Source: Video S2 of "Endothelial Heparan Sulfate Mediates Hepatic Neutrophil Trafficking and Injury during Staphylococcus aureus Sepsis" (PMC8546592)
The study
The authors infect mice intravenously with Staphylococcus aureus and ask how heparan sulfate on the blood vessel lining affects the liver's response, using proteomics, mice with Ndst1 deleted by Tie2Cre, and intravital microscopy.

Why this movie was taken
It is part of the basic description of the liver soon after infection, filmed in a living, anaesthetised mouse by time-lapse confocal microscopy (z-stacks). 5 × 10^7 CFU of GFP-expressing S. aureus (green) were injected immediately after imaging began. Injected Ly6G-AF647 antibody labels neutrophils strong magenta; weak magenta is sinusoids, with some nonspecific tissue staining. Single panel after a title card; a white arrow marks one neutrophil to follow. The mouse genotype is not stated for this movie. The stated interval is 90 s per image, displayed at 12 frames/s; the title card says "60 min video". No clock or scale bar is visible in the last frame.

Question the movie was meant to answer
How do neutrophils and bacteria in the liver behave relative to each other over time?

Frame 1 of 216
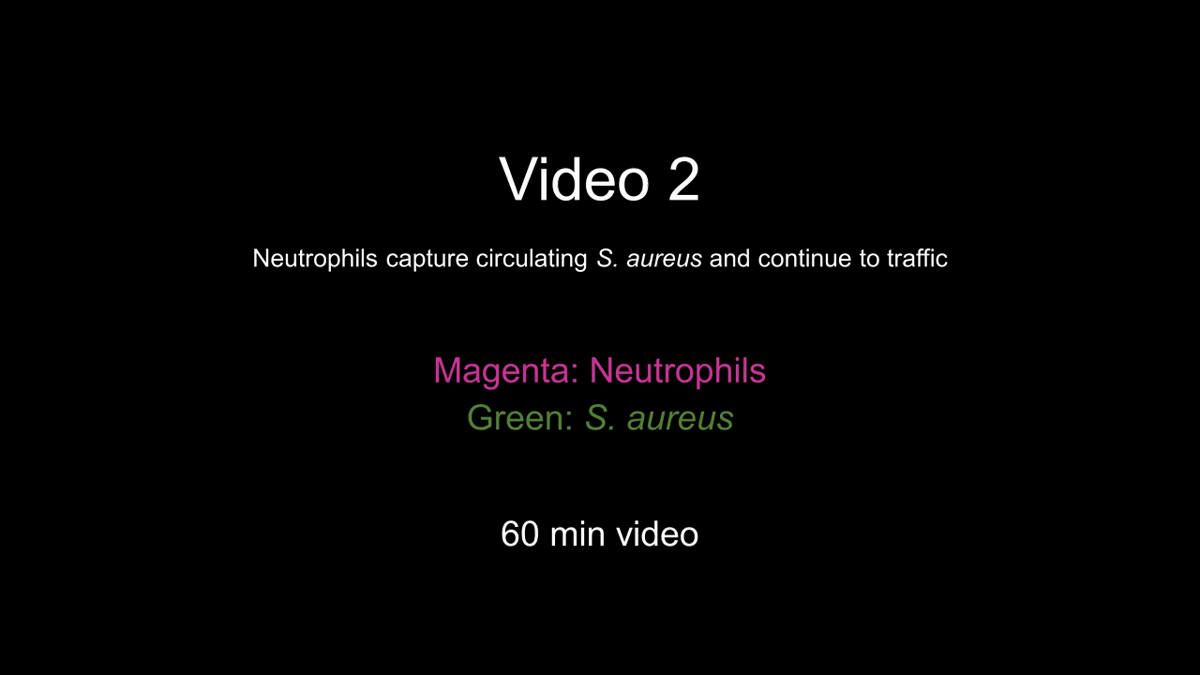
The liver sinusoids, narrow capillaries lined by fenestrated endothelium, filter blood arriving slowly from the portal vein and hepatic artery. In other intravital work, Kupffer cells anchored inside these vessels catch most intravenously delivered S. aureus within minutes. Neutrophils are the mobile arm: they slow, adhere and crawl along the endothelium, partly through CD44 binding hyaluronan in inflamed sinusoids and partly through integrins, and can phagocytose bacteria they meet. Endothelial heparan sulfate can present chemokines and support adhesion, hence the wider study's interest in Ndst1, an enzyme that sulfates it; this mouse's genotype is not given.

Here GFP reports the bacteria and injected anti-Ly6G marks neutrophils strongly, with weaker signal outlining sinusoids. Kupffer cells carry no label, so bacteria that stop away from any neutrophil could be held by them, by endothelium or by a clump lodged in the vessel. A real capture should show GFP moving with a Ly6G-positive cell over several images; overlap in one projected z-stack could be mere stacking in depth.

No tissue is visible yet, only a title card, so the liver's starting state is unknown. Its statement that neutrophils capture circulating bacteria and keep trafficking is the authors' conclusion, still to be checked against the cells.

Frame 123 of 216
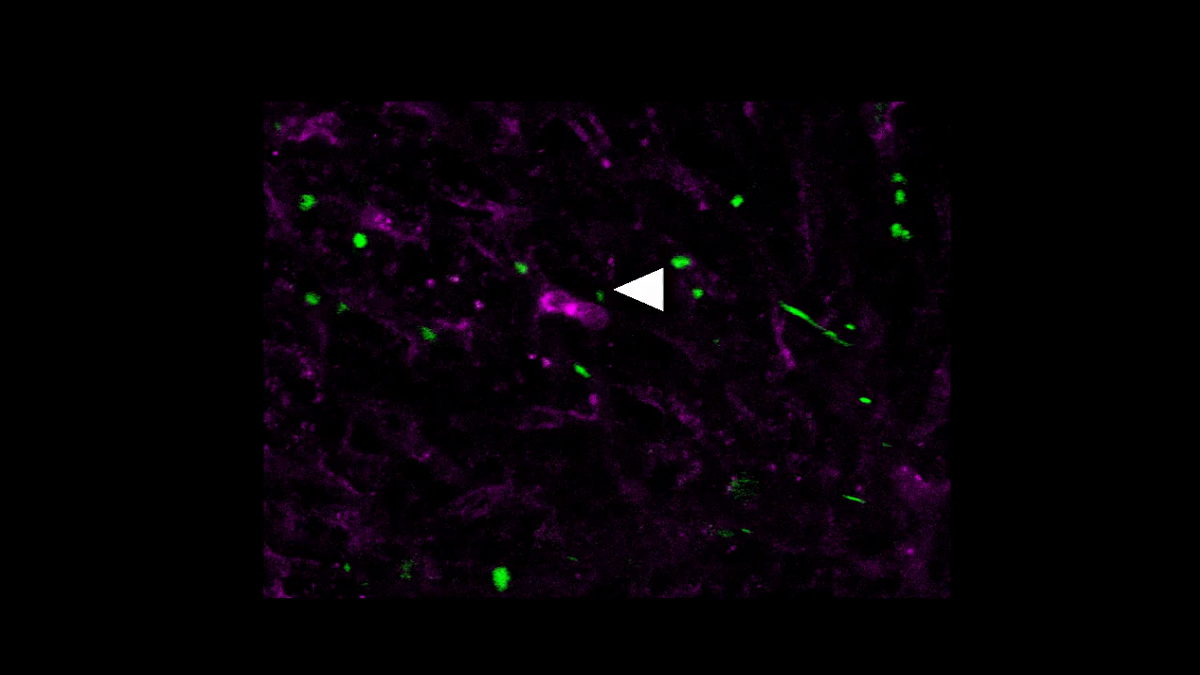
Bacteria have already reached the liver, so the moment of injection, said to follow the start of imaging, is not shown. Compact GFP foci are scattered through the tissue, most with no strongly Ly6G-positive cell beside them; one image cannot tell held bacteria from those still in the blood. Many foci are about a quarter of the marked neutrophil's length, too large for a single coccus about 1 µm across, so they are probably clumps or groups, some perhaps in unlabelled Kupffer cells, though blur enlarges them too. The thin GFP streaks may be bacteria carried by blood during the scan, since a fast-moving particle smears along its path.

The marked neutrophil is elongated, as expected of a cell fitting its body to a narrow sinusoid and perhaps crawling, but one image cannot give its speed or direction. A faint GFP focus lies just off its flank without clear overlap. This is proximity, not yet capture: the focus could be touching a thin, poorly labelled protrusion, sitting on nearby endothelium, or lying at another depth. Travelling with the neutrophil in later images would favour capture.

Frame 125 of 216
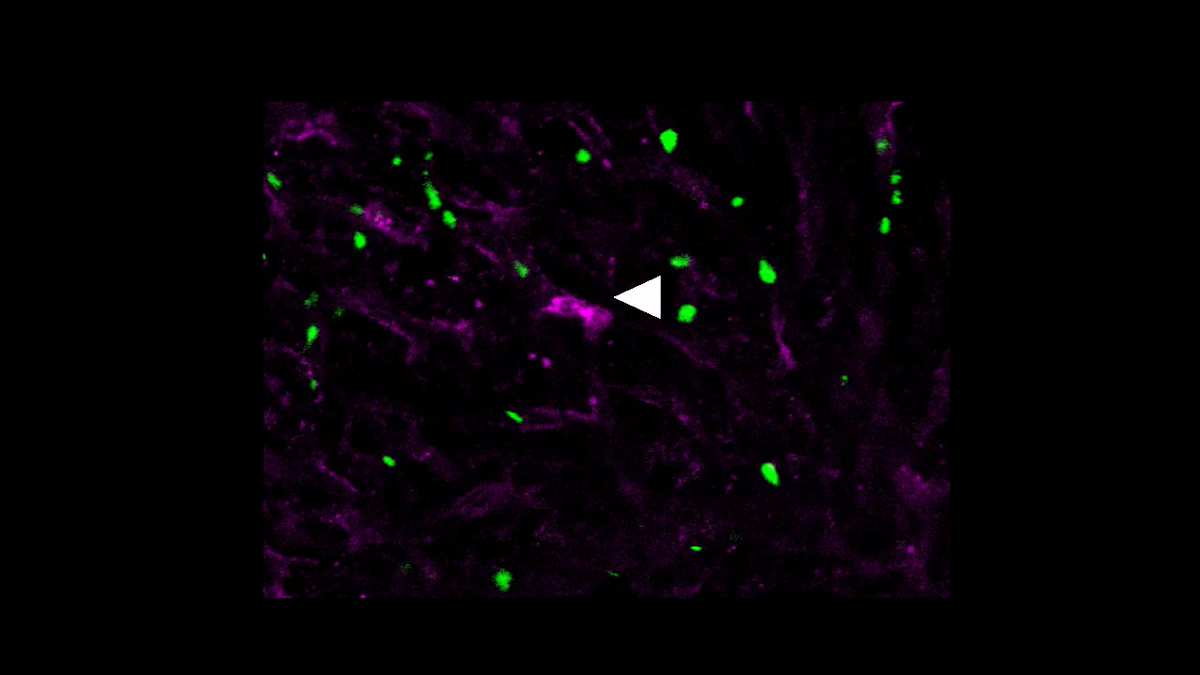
The liver is holding some bacteria while others still pass through or shift. Across one new z-stack, about 90 s by the stated interval, only about a third of the earlier GFP foci keep their places, including the one just upstream or downstream of the marked neutrophil along its apparent vessel line, as expected if Kupffer cells or endothelium grip them. The rest vanish or shift, along with the long streaks, and large new foci appear in places that were empty. The new ones may be fresh arrests, passing clumps or changes in depth.

The marked neutrophil stays put but changes shape, pushing out a blunt bulge at one end. It is probably adherent and remodelling its actin, perhaps probing the wall, with little net crawling. The faint GFP focus beside it is gone and no GFP is visible within the cell, so this contact gives no evidence of capture; the bacteria probably washed on or left the imaged depth.

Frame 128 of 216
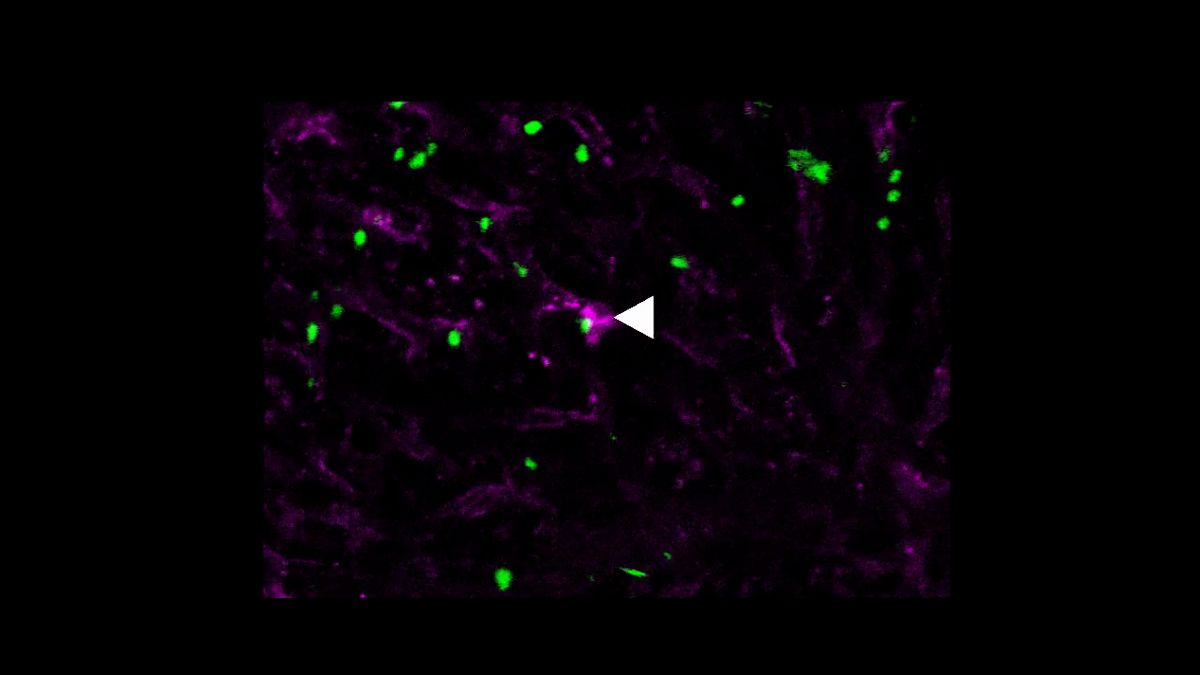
The marked neutrophil has now met bacteria: a compact GFP focus, absent one z-stack earlier (about 90 s by the stated interval), lies against its thick end and partly overlaps the Ly6G signal. It is probably a first contact or early capture, with bacteria delivered by blood or reached by the cell's own extension. Stacking in depth remains possible, and surface binding cannot be told from a closed phagosome.

The neutrophil is also reshaping. Its Ly6G signal gathers into a branched mass around the focus, while the other end thins to a beaded strand, as expected if actin-driven protrusions form at the contact and the rear is drawn in. The cell has advanced little.

Elsewhere, several small foci, including a row along one sinusoid, hold their places and are probably firmly bound. Several large foci have gone, including one near the neutrophil, so these were probably transient or loosely held rather than lasting arrests. A new ragged GFP patch probably moved while being scanned.

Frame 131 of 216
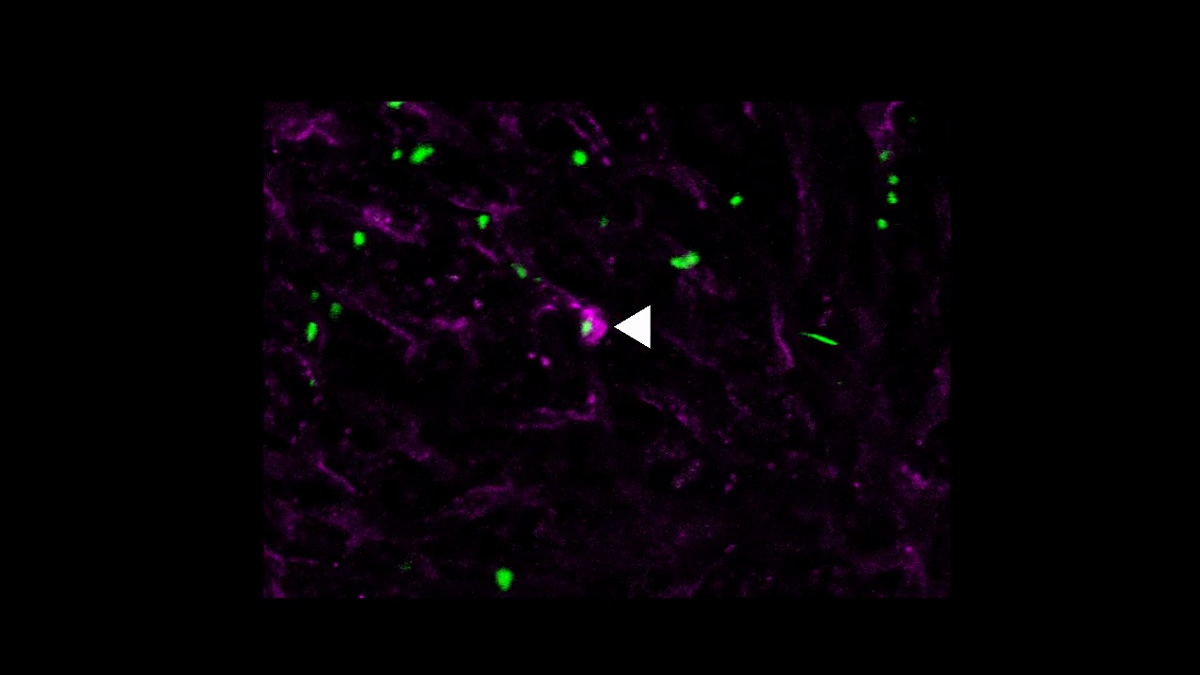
The marked neutrophil is probably engulfing the bacteria it met. In the one new z-stack (about 90 s by the stated interval), the GFP focus persists, and Ly6G signal now curves around much of it where before the focus sat at the cell's edge. The side branches have gone and the cell body is compact and rounded, with a thin strand still trailing along the vessel line. This fits actin-rich membrane closing around the cargo while other protrusions retract and crawling pauses. Persistence makes chance stacking in depth less likely, but cell and focus have hardly moved, so travel together is untested. The neutrophil could instead be wrapping bacteria still fixed to the vessel wall, and a closed phagosome cannot be confirmed.

Elsewhere, the row along one sinusoid still holds, supporting firm binding, while the ragged patch and several compact foci have gone. One persistent focus has lengthened, perhaps by gaining bacteria, and a new streak suggests some still circulate.

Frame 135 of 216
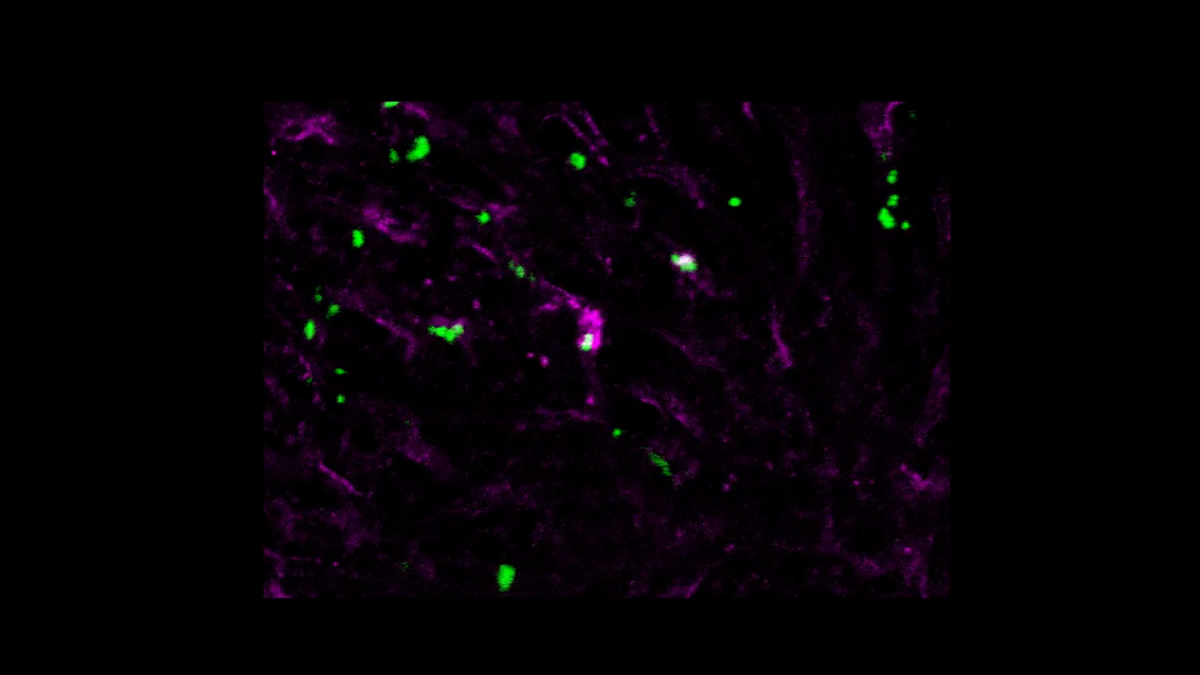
The marked neutrophil now appears to carry its bacteria. Over two new z-stacks (about 3 min by the stated interval), Ly6G signal first closes into a ring around the GFP focus. The cell then stretches along the vessel line, and the focus shifts with its advancing end by about a third of a cell length, while neighbouring foci barely move. This weakens my idea of bacteria still fixed to the wall and favours uptake, with actin-driven protrusion resuming after a pause. The strand behind remains attached, so crawling is only beginning, and a sealed phagosome is still unproven.

A second bacterial group, previously held without Ly6G, acquires strong overlapping signal within one z-stack and keeps it. Another neutrophil has probably reached it, although no extended cell body is visible; antibody sticking to bacterial protein A is possible but would be oddly selective.

The row in one sinusoid gains bacteria, while a large cluster elsewhere appears and disappears, so delivery and loss continue.

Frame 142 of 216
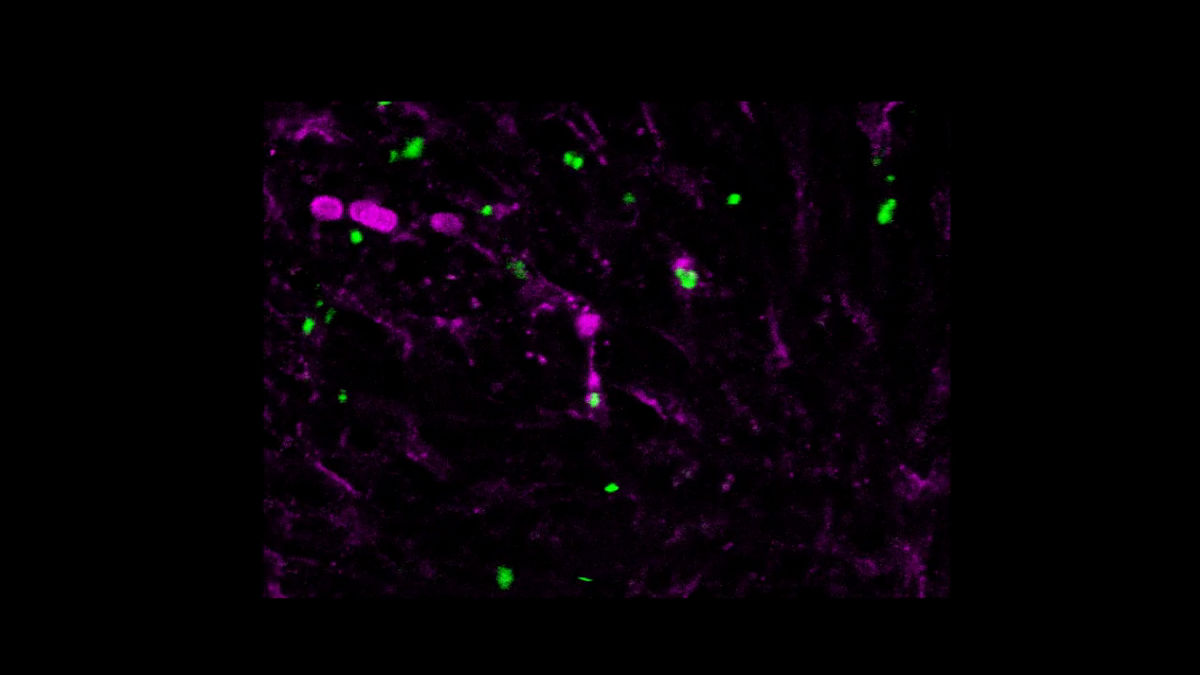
The marked neutrophil is transporting bacteria along its sinusoid while much of its body stays behind. Over three new z-stacks (about 4.5 min by the stated interval), the GFP focus leaves the rounded body in growing steps, always with Ly6G signal at its side, and the bridge between thins to a beaded strand. Travel together strongly favours capture. The cell is probably pulling forward from a firmly adherent rear, but two neutrophils separating, or a fragment pinching off, would look similar.

At the second bacterial group, Ly6G shifts to one side of the GFP. This favours a neutrophil moving against the bacteria over antibody stuck to protein A.

Rounded, strongly Ly6G-positive profiles appear in a line within one z-stack. These are probably neutrophils carried in by blood, not yet spread for crawling; in inflamed liver sinusoids neutrophils can adhere without first rolling (PMC4330908), so their shape need not mean rolling. One fast cell caught at successive depths could also make several profiles. They carry no visible GFP. Elsewhere a large cluster leaves, while many foci stay held.

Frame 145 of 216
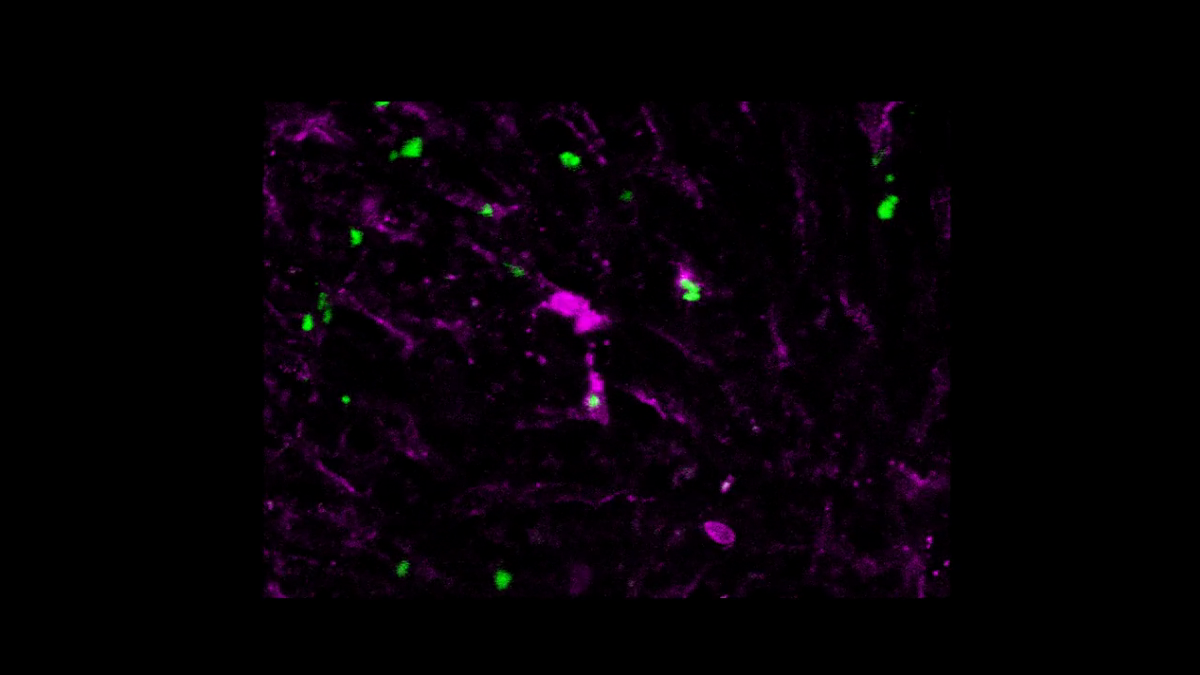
The neutrophil material carrying bacteria has probably separated from the body behind it. Over about one new z-stack, the Ly6G bridge breaks into beads, while the GFP focus barely moves and gains Ly6G signal on most sides in a broader, wedge-shaped profile. Continued association supports capture, but transport has paused.

The body behind, small and round before, is now a large, elongated mass with pointed ends and no visible GFP. That is a lot of material for one cell to gain by spreading, so a second neutrophil has probably arrested there, or more of the cell has entered the imaged depth. My picture of one cell stretched from an adherent rear is therefore less secure; two neutrophils parting now fits at least as well.

The row of rounded neutrophil profiles has gone, so they were passing rather than firmly adhering, although one could have supplied the new mass. Another oval profile, without GFP, appears elsewhere. The bacterial focus beside the row stays put, and two compact foci elsewhere disappear.

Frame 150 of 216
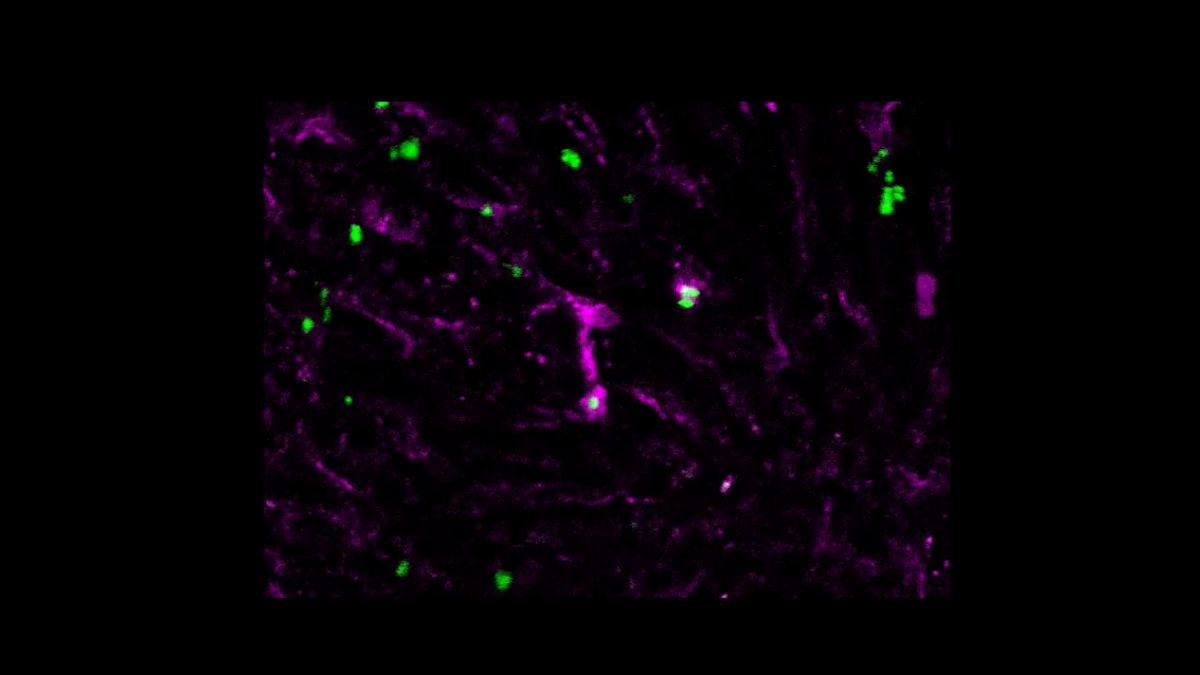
The neutrophil material behind the captured bacteria is now moving toward them. Over about two new z-stacks (3 min by the stated interval), the large Ly6G-positive mass first bends toward the bacteria-bearing part, then thins as a thick column fills the beaded gap. My reading of a separation now looks premature: either one stretched cell is drawing its rear forward, or a second neutrophil is crawling along the same sinusoid to join the first, perhaps following chemoattractants. The GFP focus stays put while Ly6G signal surrounds it more completely, which supports uptake but not killing.

At the second bacterial group, Ly6G shifts back over the GFP, as expected of a neutrophil still working at held bacteria.

Other neutrophils pass by: one oval profile appears beside a held GFP focus and is gone by the next z-stack, leaving the focus behind. Several small GFP foci also come and go, whereas the row in one sinusoid gains more, so bacteria probably still arrive by blood and stick there preferentially.

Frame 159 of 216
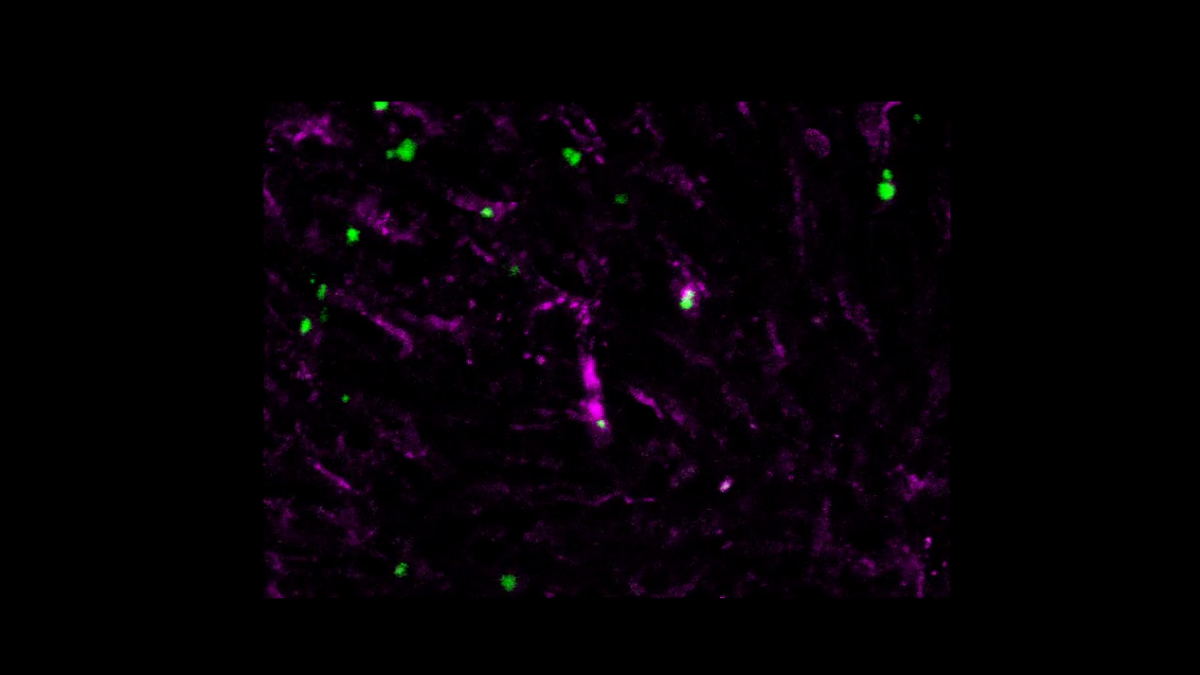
The marked neutrophil material is probably pulling in its rear and crawling on with its bacteria. Over about four new z-stacks (6 min by the stated interval), the side mass at the vessel branch disappears within one stack. The column behind then shortens into a compact, two-lobed body, leaving beads that may be retraction remnants or stained endothelium. The GFP focus advances slowly with this body, and faint Ly6G signal extends ahead, like a protruding front. A second neutrophil pressed behind the first, or one that washed off the branch, still fits. The focus shrinks and dims, perhaps from phagosomal acidification or killing, bacterial loss or a depth change.

At the second bacterial group, Ly6G stays against the GFP as it becomes more compact, suggesting continued handling in place.

Other rounded, GFP-free neutrophils appear in successive places for single stacks, so most are still passing. One strung-out bacterial group without strong Ly6G condenses into a rounder clump, perhaps gathered by an unlabelled Kupffer cell, though some bacteria may simply have left.

